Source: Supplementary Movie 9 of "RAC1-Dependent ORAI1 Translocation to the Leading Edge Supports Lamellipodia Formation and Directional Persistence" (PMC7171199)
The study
The authors use human U2OS osteosarcoma cells to ask what controls where the plasma membrane calcium channel ORAI1 sits in migrating cells, and what the small GTPase RAC1 has to do with it.

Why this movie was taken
It is one of three matching movies comparing cells that stably express Flag-tagged wild-type RAC1, constitutively active RAC1 (G12V) or dominant negative RAC1 (T17N). This one is the G12V cell. The Flag-RAC1 itself is not visible. Green is ORAI1-GFP; red is mCherry-cortactin (an actin regulator used as a lamellipodia marker), both transiently transfected; yellow is where the two signals overlap. Live cells in L-15 medium with 10% serum, epifluorescence, single merged panel. The red circle marks the fixed region where intensity was measured. Scale bar 10 µm. No clock is printed; the stated rate is one frame every 3 s for 4 min, but the file has 119 frames, so the exact interval is unsure.

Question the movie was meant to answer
How do ORAI1 and cortactin signals at the cell edge, and the edge itself, behave over time in a cell with active RAC1?

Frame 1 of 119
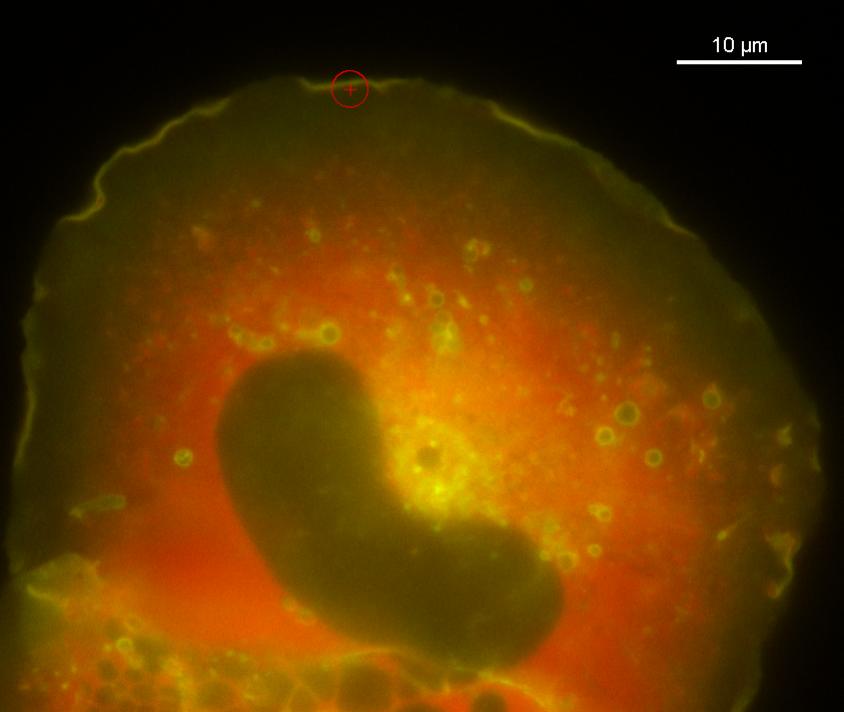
RAC1-GTP normally drives a lamellipodium by activating the WAVE complex and Arp2/3, which build branched actin that cortactin binds and stabilises; GTP hydrolysis then switches RAC1 off, helping the edge alternate between protrusion and retraction. G12V blocks that hydrolysis, so this U2OS cell should carry a pool of RAC1 that stays on, probably alongside its own switchable RAC1. ORAI1 is the plasma membrane channel that STIM1 opens when ER calcium falls; in earlier U2OS work ORAI1 co-precipitated with cortactin and stayed with it during ruffling (PMC5428229). The movie asks whether the two stay together at an edge with active RAC1, and whether that edge still moves.

The cell is already broadly spread, with a thin lamella curving around most of its visible margin rather than one narrow front. ORAI1 and cortactin overlap in wavy, discontinuous edge segments, probably ruffles or active lamellipodial stretches. Folded membrane also brightens in epifluorescence, so overlap alone does not prove selective recruitment. Much cortactin remains in the thicker cytoplasm and is low in the nucleus.

ORAI1 also marks a compact pool in the nuclear indentation, probably Golgi or recycling endosomes, and the rims of round vesicles up to about 2 µm across. Their size and the ruffle-like folds near the flank suggest macropinosomes. In macrophages active RAC1 builds the cups, but closure needs RAC1 to switch off (PMC8203412); one frame cannot show the origin here.

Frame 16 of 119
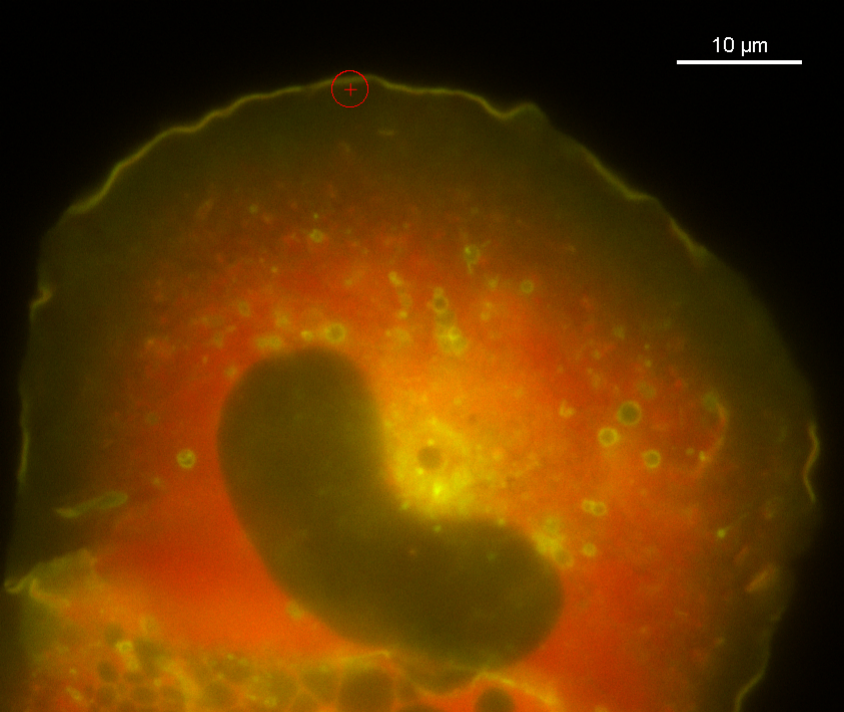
The margin folds and flattens continuously, but the cell gains almost no ground. Over 15 frames (about 30-45 s), the wavy stretch on the upper left straightens and joins its neighbours into a nearly continuous band of ORAI1 and cortactin across the front. Just right of the measuring circle, a lip without a band pushes out about 0.8 µm by frame 10, then drops back about 1.3 µm over the next five frames as ORAI1 and cortactin brighten there together. A retreating lip that thickens or folds back, with retrograde flow outpacing Arp2/3 assembly, would do this; neither is measured. ORAI1 could be recruited there or simply lie in the folded membrane. On the right flank a new band brightens from about frame 6, while the folds there shrink or break up.

A curved band, richer in cortactin than ORAI1, forms inside the right flank beside a vesicle that blurs, perhaps by leaving focus. It may be a dorsal ruffle or actin around a closing cup. The other large vesicles persist and drift little; none is seen forming, so their macropinocytic origin remains unproven.

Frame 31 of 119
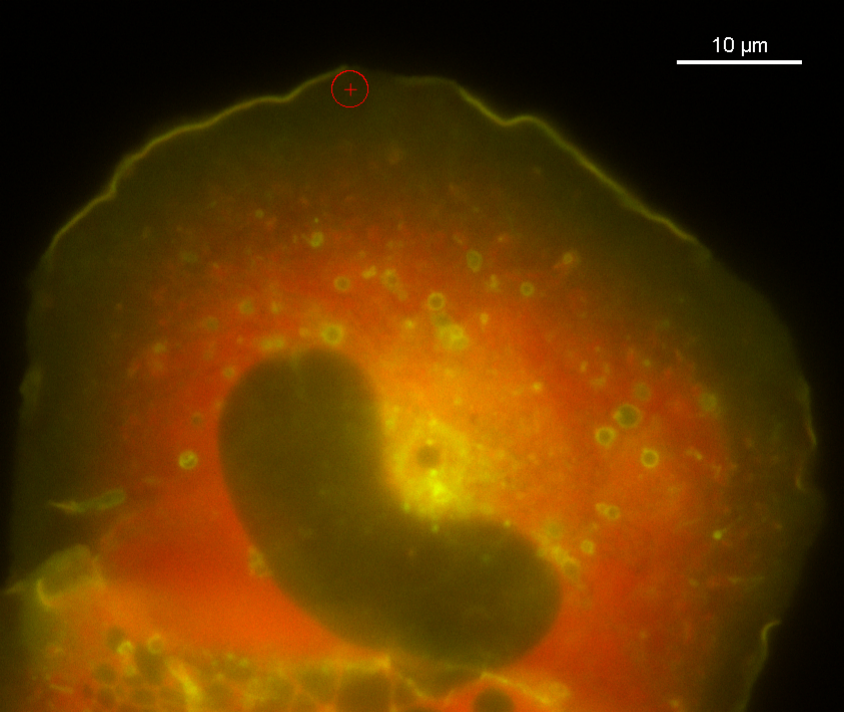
The edge switches locally between banded and smooth states, so active RAC1 has not locked it into one pattern. At the apex, ORAI1 and cortactin fade together by about frames 20-23 while the margin advances slightly under 1 µm. On the right shoulder, broken segments join into one band; on the left, the band runs down the flank around frames 23-26, then largely fades there by frame 31. A thickened or folded lip flattening as it extends would explain brightness falling without retraction, although local loss of branched actin is also possible. The apex has nearly left the measuring circle, so a drop measured there would mix edge movement with real fading.

Behind the right shoulder, a small cortactin-rich dorsal fold appears around frames 17-19, bends into a C and closes visually into a ring by about frame 25. ORAI1 is on it throughout, and it is still present at frame 31. This is what a macropinocytic cup rounding up would look like, although sealing is not shown. The larger cortactin-rich arc inside the right flank instead breaks up within about 10 frames and leaves no clearly new vesicle, so not every dorsal ruffle yields one. The large ORAI1-rimmed vesicles nearby stay almost in place, so they are long-lived compared with the ruffles.

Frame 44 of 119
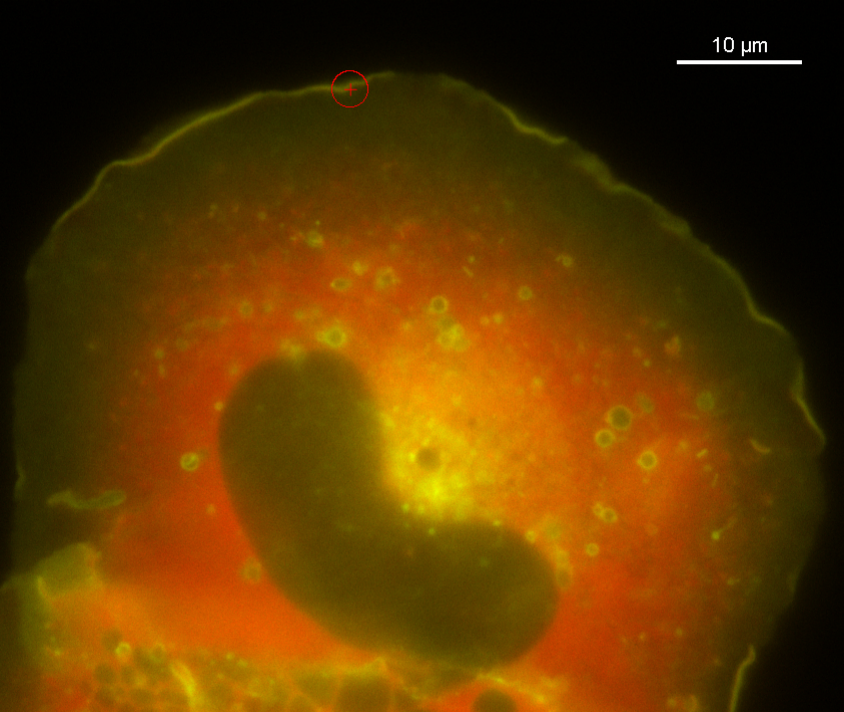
The edge now retracts at the measuring circle while pushing out on the upper left shoulder, so assembly and retraction stay local in this cell. The apex at the circle falls back about 1 µm by frame 39, and ORAI1 and cortactin reappear there together from about frame 34. On the upper left shoulder the reverse happens: the band is lost around frames 33-40 as the margin advances about 0.5-1 µm, then starts to return. Brightening during retraction fits a lip that lifts or folds back as retrograde flow outpaces assembly; renewed branched actin assembly could add to it. The band now crosses the measuring circle, so a rise measured there would partly reflect the edge moving back in.

On the right shoulder the long band breaks into segments, leaving bands on only about a third of the margin around frame 41. A new one strengthens further down the flank from about frame 37. The hooked fold near the rear shifts about 2 µm further rearward, so activity may travel sideways along the edge, though independent local ruffles could look similar. A small curved fold appears inside the right flank from about frame 40, but forms no visible vesicle.

The ring behind the right shoulder loses nearly half its cortactin while ORAI1 stays on it, as expected if a new vesicle sheds its actin coat. ORAI1 can therefore remain where cortactin leaves. The large ORAI1-rimmed vesicles persist.

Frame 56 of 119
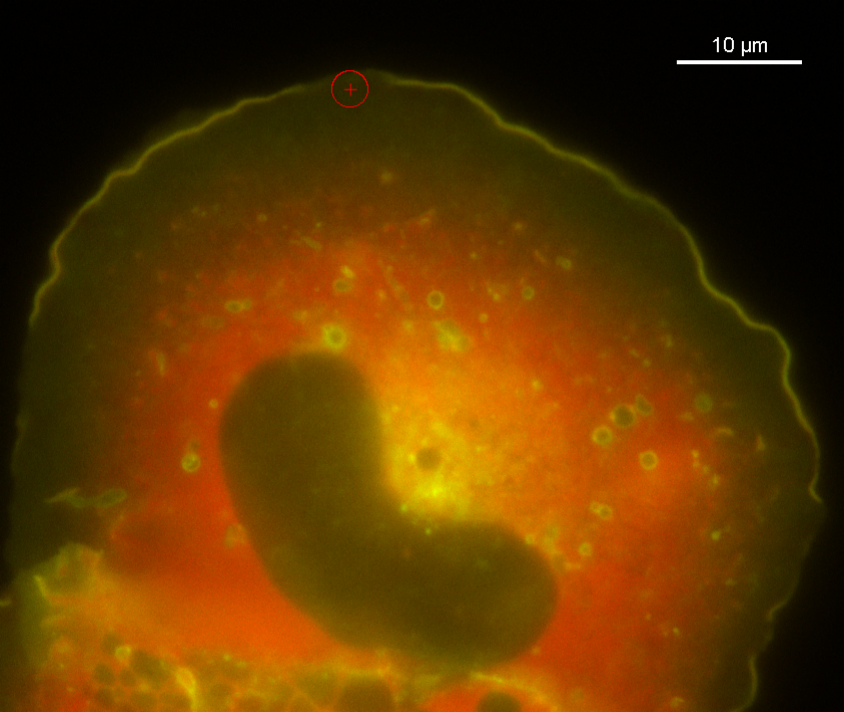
The margin of this cell reorganises again, and bands come back over most of it, from about half to four fifths of the visible edge. On the right shoulder, diffuse folds flatten into a weakly marked edge by about frame 48-50. ORAI1 and cortactin then return together as a nearly continuous wavy band by frame 54. Further down that side, a stretch that had been bare and pushed out brightens from about frame 44 and falls back about 1 µm. Meanwhile the apex at the measuring circle advances roughly 0.6 µm and loses its band. This inverse pattern favours a thin lip that brightens as retrograde flow lifts or thickens it, although renewed Arp2/3 assembly could add to it. The drop in the circle again mixes edge movement with fading.

The leading ends of the bands shift rearward by several micrometres along both flanks, which strengthens the case for sideways spread, perhaps through membrane tension or actin-regulator feedback. At the edge, ORAI1 and cortactin show no visible lag, so selective recruitment remains unproven. On the ring behind the right shoulder, cortactin falls close to its surroundings while the ORAI1 rim stays. The largest ORAI1-rimmed vesicles persist.

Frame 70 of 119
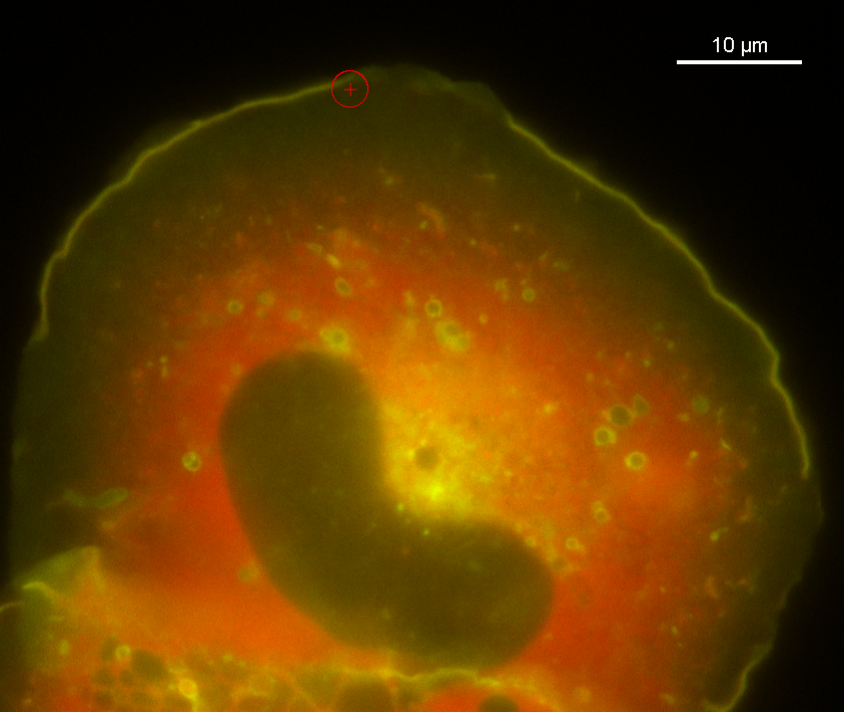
By frame 61 ORAI1 and cortactin form a band through the measuring circle, where the margin drops back slightly, and bands now cover about nine tenths of the visible edge. This front-wide folded state is brief. From about frames 63-67, the edge just beside the circle, toward the right shoulder, loses its band and pushes out roughly 1.5 µm by frame 70 as a bare lip. Thin protrusion and folded retraction thus coexist within a few tens of micrometres. The bare lip lies several micrometres further along the margin than at frame 56, consistent with a protrusion wave, or with a separate local switch.

The right-shoulder band persists, straightening as its bulges fall back about 1 µm and its notch fills, perhaps through membrane tension. Its rear end does not spread further down the flank, which weakens the earlier case for steady rearward spread; instead it detaches from the outer margin and leaves dim lamella beyond it. Faint membrane also extends beyond other parts of the bands, suggesting folds lifted behind a thin leading lip. Most large ORAI1-rimmed vesicles stay put; one near the right flank drifts inward about 1 µm.

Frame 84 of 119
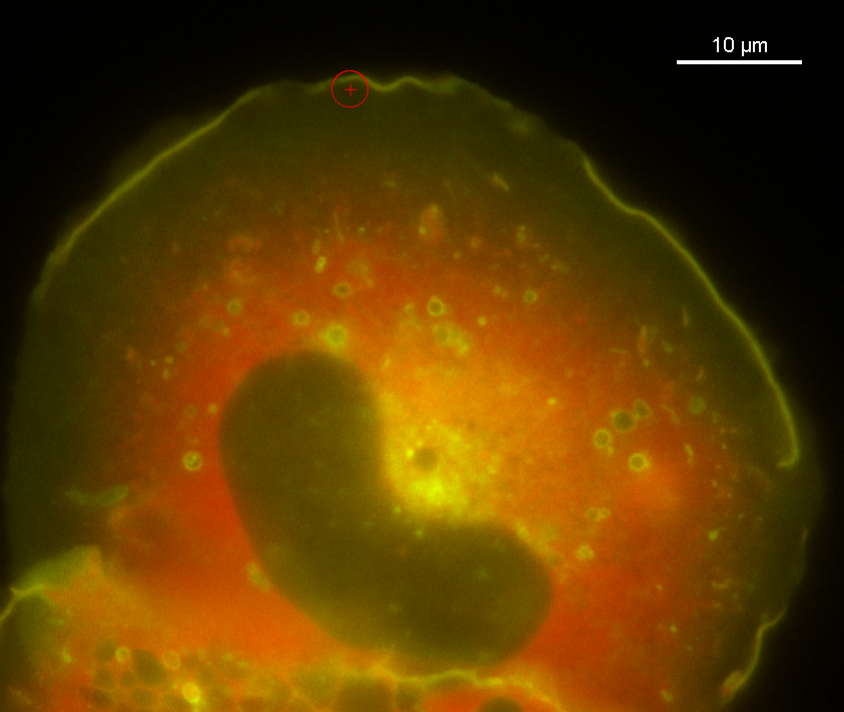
The edge of this G12V RAC1 cell keeps cycling, and its bare protruding lip now moves sideways, which supports a travelling wave. From about frame 72, the front end of the right-shoulder band turns diffuse and thin membrane spreads past it; by frame 84 it has withdrawn about 7 µm down the shoulder. The exposed margin advances about 1-1.5 µm, mostly within five frames, as expected if a fold flattens outward. Behind it, the former bare lip at the apex drops back about 1 µm while ORAI1 and cortactin return together from frame 77. That band reaches the measuring circle by frames 82-84, after a dim interval there. A second bare lip opens beside the circle on the left, advancing about 1.2 µm, so local switches probably also contribute.

The rest of the right-shoulder band straightens and keeps falling back, by about 1 µm at its lower end, without losing ORAI1 or cortactin. Its rear end curls inward while dim lamella remains outside it. This favours a ruffle lifted by retrograde flow over simple enrichment at the outermost edge. The large ORAI1-rimmed vesicles persist.

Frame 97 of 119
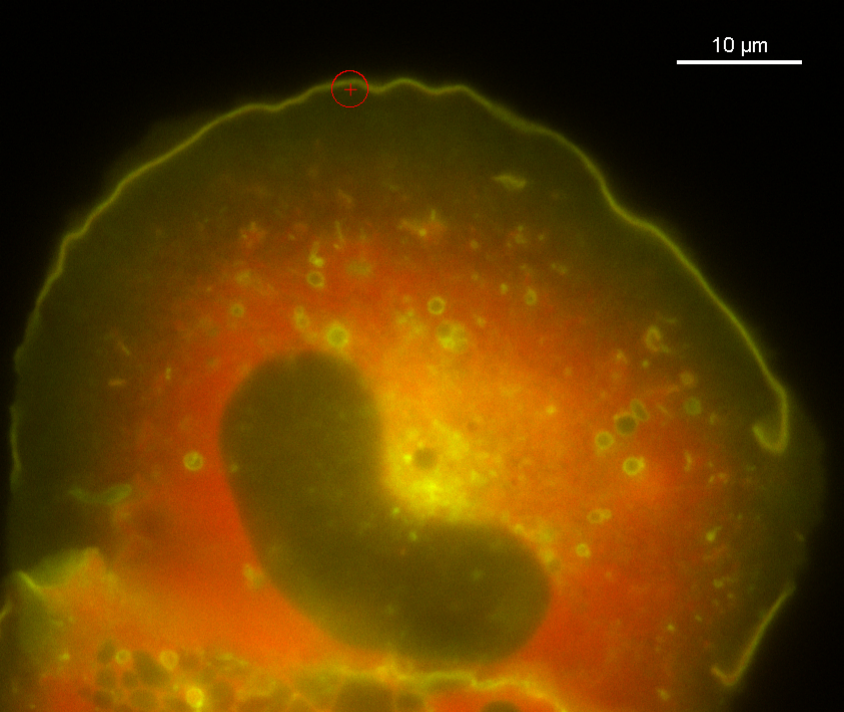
The edge now shifts almost entirely into its folded, slightly retracting state, as it briefly did near frame 61. The bare lip left of the measuring circle falls back about 1.5 µm as ORAI1 and cortactin return together, by about frame 91. Just right of the circle, a small lip pushes out to about frame 90 and then drops back about 1.4 µm as its band returns. The gap on the right closes by frame 95, and the band runs from the left flank to the right shoulder, with its left end extending well down the flank. Such broad synchrony fits a shared influence, such as membrane tension, better than a single travelling wave. The margin in the circle barely moves, so its signal is less confounded by edge displacement here.

On the right shoulder, the band falls back by up to about 0.7 µm and its rear end curls inward into a hook, leaving dim lamella outside, as expected for a lifted ruffle.

Deeper inside that flank, an elongated ORAI1- and cortactin-bearing fold bends into a C and becomes nearly ring-shaped by frame 97. A smaller fold beside it does the same and rounds up into a spot. Like the earlier ring behind the shoulder, they look like forming macropinosomes, although closure and internalisation are not shown.

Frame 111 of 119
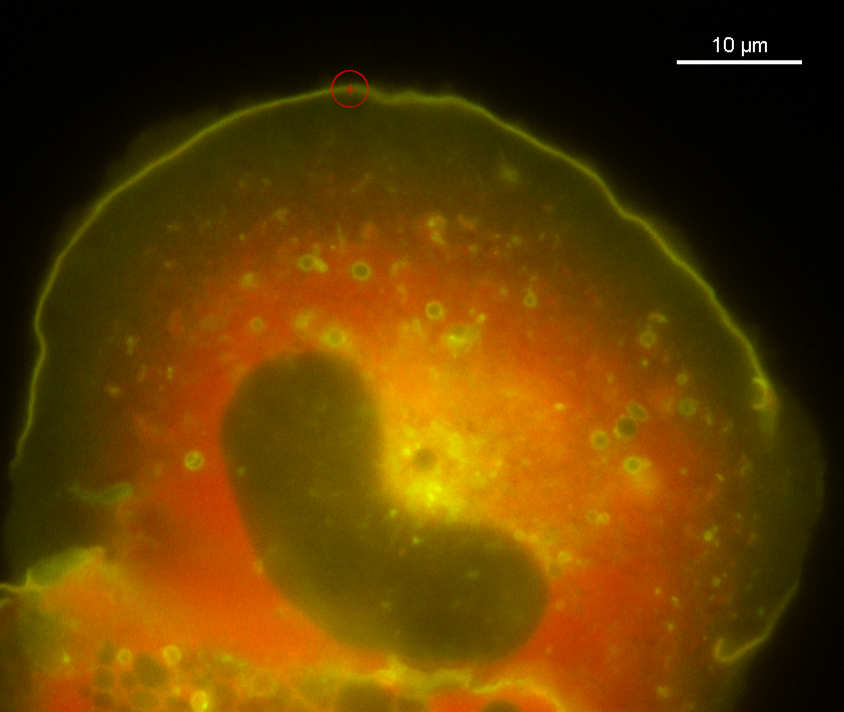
The retracting state now takes in most of the front, and the margin smooths as it pulls in. ORAI1 and cortactin stay together in a continuous band while the apex beside the measuring circle and the upper right shoulder fall back about 1 µm, and the left flank about 2 µm. Loss of the small bulges fits retrograde flow exceeding Arp2/3-driven assembly along a tensed edge, though neither flow nor tension is measured. Within the circle the retreat is only about 0.5 µm.

The hook on the right shoulder spreads into a loop, then collapses by frames 109-111 into a compact fold, with dim lamella still outside, as expected for a ruffle folding onto the dorsal surface.

Deeper in that flank, the C-shaped fold becomes a round ring just over 1 µm wide by about frame 104 and persists. Its cortactin fades by about a third while ORAI1 stays on the rim, repeating the sequence of the earlier ring and strengthening the case for macropinosome formation. Sealing is still unproven without a fluid tracer, and in macrophages sustained RAC1 activity stalls cups before closure (PMC8203412). A fold nearer the front bends into a V and then disperses without leaving a vesicle, so not every ruffle yields one.

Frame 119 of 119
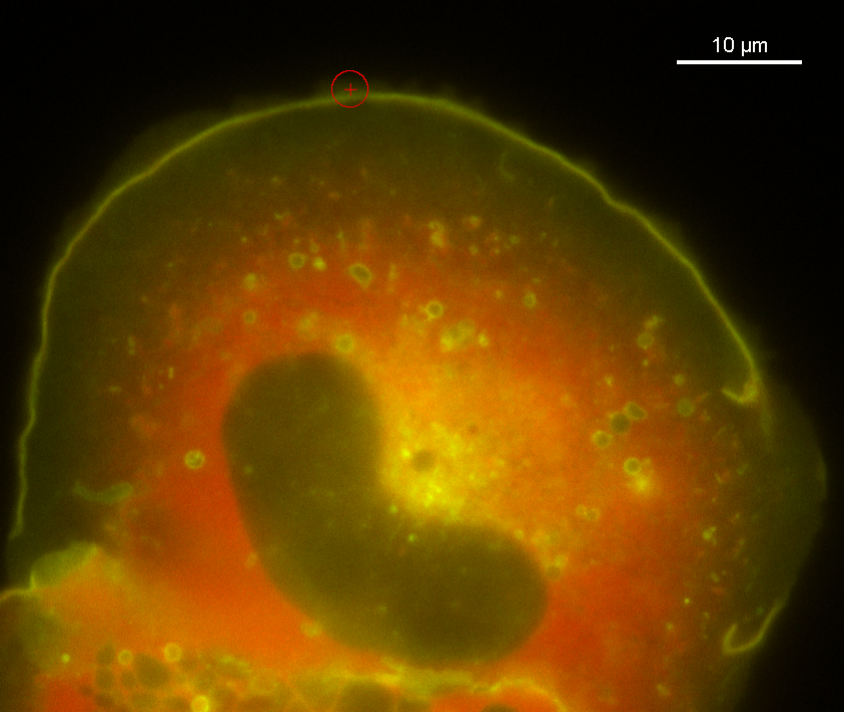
The front is in its folded, slowly retracting state as the movie ends. ORAI1 and cortactin remain together in one continuous, smoother band while the apex at the measuring circle falls back about 0.6 µm. The band still lies inside the circle, so the signal there is not lost. Faint membrane tufts persist outside the band, as expected if it is a lifted ruffle that leaves thin lamella or retraction fibres behind. On the left flank, the band's rear end spreads about 5-6 µm further back, so folding is still recruiting new margin.

On the right shoulder, the compact fold reopens into a loop around frames 114-116, then an inward hook, so its earlier collapse was not final. The new ring deeper in that flank persists, but sealing remains unproven.

Overall, this G12V cell protrudes, folds and retracts repeatedly and ends with most of its banded front about 1-2.5 µm behind its start. At the edge, ORAI1 and cortactin rise and fall together without visible lag, but recruitment and membrane folding cannot be separated here.

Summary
RAC1 G12V cannot hydrolyse GTP efficiently, so it should keep signalling to WAVE and Arp2/3. Yet this cell's edge is not locked in one state. Times are approximate (2-3 s per frame). At the start, ORAI1 and cortactin share short, wavy segments on about two fifths of the margin. These lengthen by frame 31 (60-90 s), while the apex advances as a dim lip, and break up again around frame 41. By frame 61 (120-180 s) bands cover about nine tenths of the front. Dim lips then open, moving 1-2 µm; one shifts along the right shoulder around frames 70-84, while others switch locally. By frames 95-97 (190-290 s) the bands cover the front again, then smooth and pull in until the end, leaving most of the banded front 1-2.5 µm behind its start. Assembly is probably outpaced by retrograde flow and folding, though neither was measured. Dorsal folds come and go; some curl into ORAI1-rimmed rings (by frames 25 and 104), while several large vesicles last throughout.

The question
Partly answered. At the edge, ORAI1 and cortactin appear, fade and reappear together without visible lag (bands in frames 31, 70, 97 and 119). They do not stay enriched continuously: both are weak on protruding lips, such as the apex in frame 31 and beside the circle in frame 70. The edge stays active but loses ground. The fixed circle partly measures edge movement; frames 84-97 are less affected. Folded membrane could explain the shared brightness, so selective ORAI1 recruitment is not shown; ORAI1 gains on cortactin in the bands late, but also across the lamella, so bleaching or a cell-wide change is likelier. In the matching wild-type movie the edge cycles in the same way and also ends retracted; in the T17N movie bands are rare and brief. Cycling therefore cannot be credited to G12V, though the comparison fits a need for RAC1 activity. Each movie shows one main cell, and channel activity is not measured.

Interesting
1. Bands brighten as the edge retracts and dim as it protrudes: bands mark about 80% of retracting samples but 48% of protruding ones. They may therefore report ruffle folding more than protrusion. Moderately sure. Test: image a membrane dye and a volume marker alongside ORAI1, with edge kymographs and confocal side views.

2. A cortactin-rich fold curls into a ring by frame 25; its cortactin then falls by about two thirds by frame 49 while ORAI1 stays. A second ring (frames 97-111) starts the same way. ORAI1 and cortactin thus part company here, and macropinocytosis could carry ORAI1 inward. The shape change is clear; sealing is uncertain, since sustained RAC1 activity blocks closure in macrophages (PMC8203412). Test: add fluorescent dextran, label surface ORAI1, and block macropinocytosis with EIPA.

3. Late bands join across the front but end on the right flank in inward hooks, with dim lamella between two hooks (frames 97 and 119). Tension could coordinate the front, while adhesions hold that lamella flat. This is a guess; phototoxicity could also produce late retraction, which the wild-type cell shares. Test: image paxillin with a membrane tension probe, change osmolarity, and repeat at lower light.

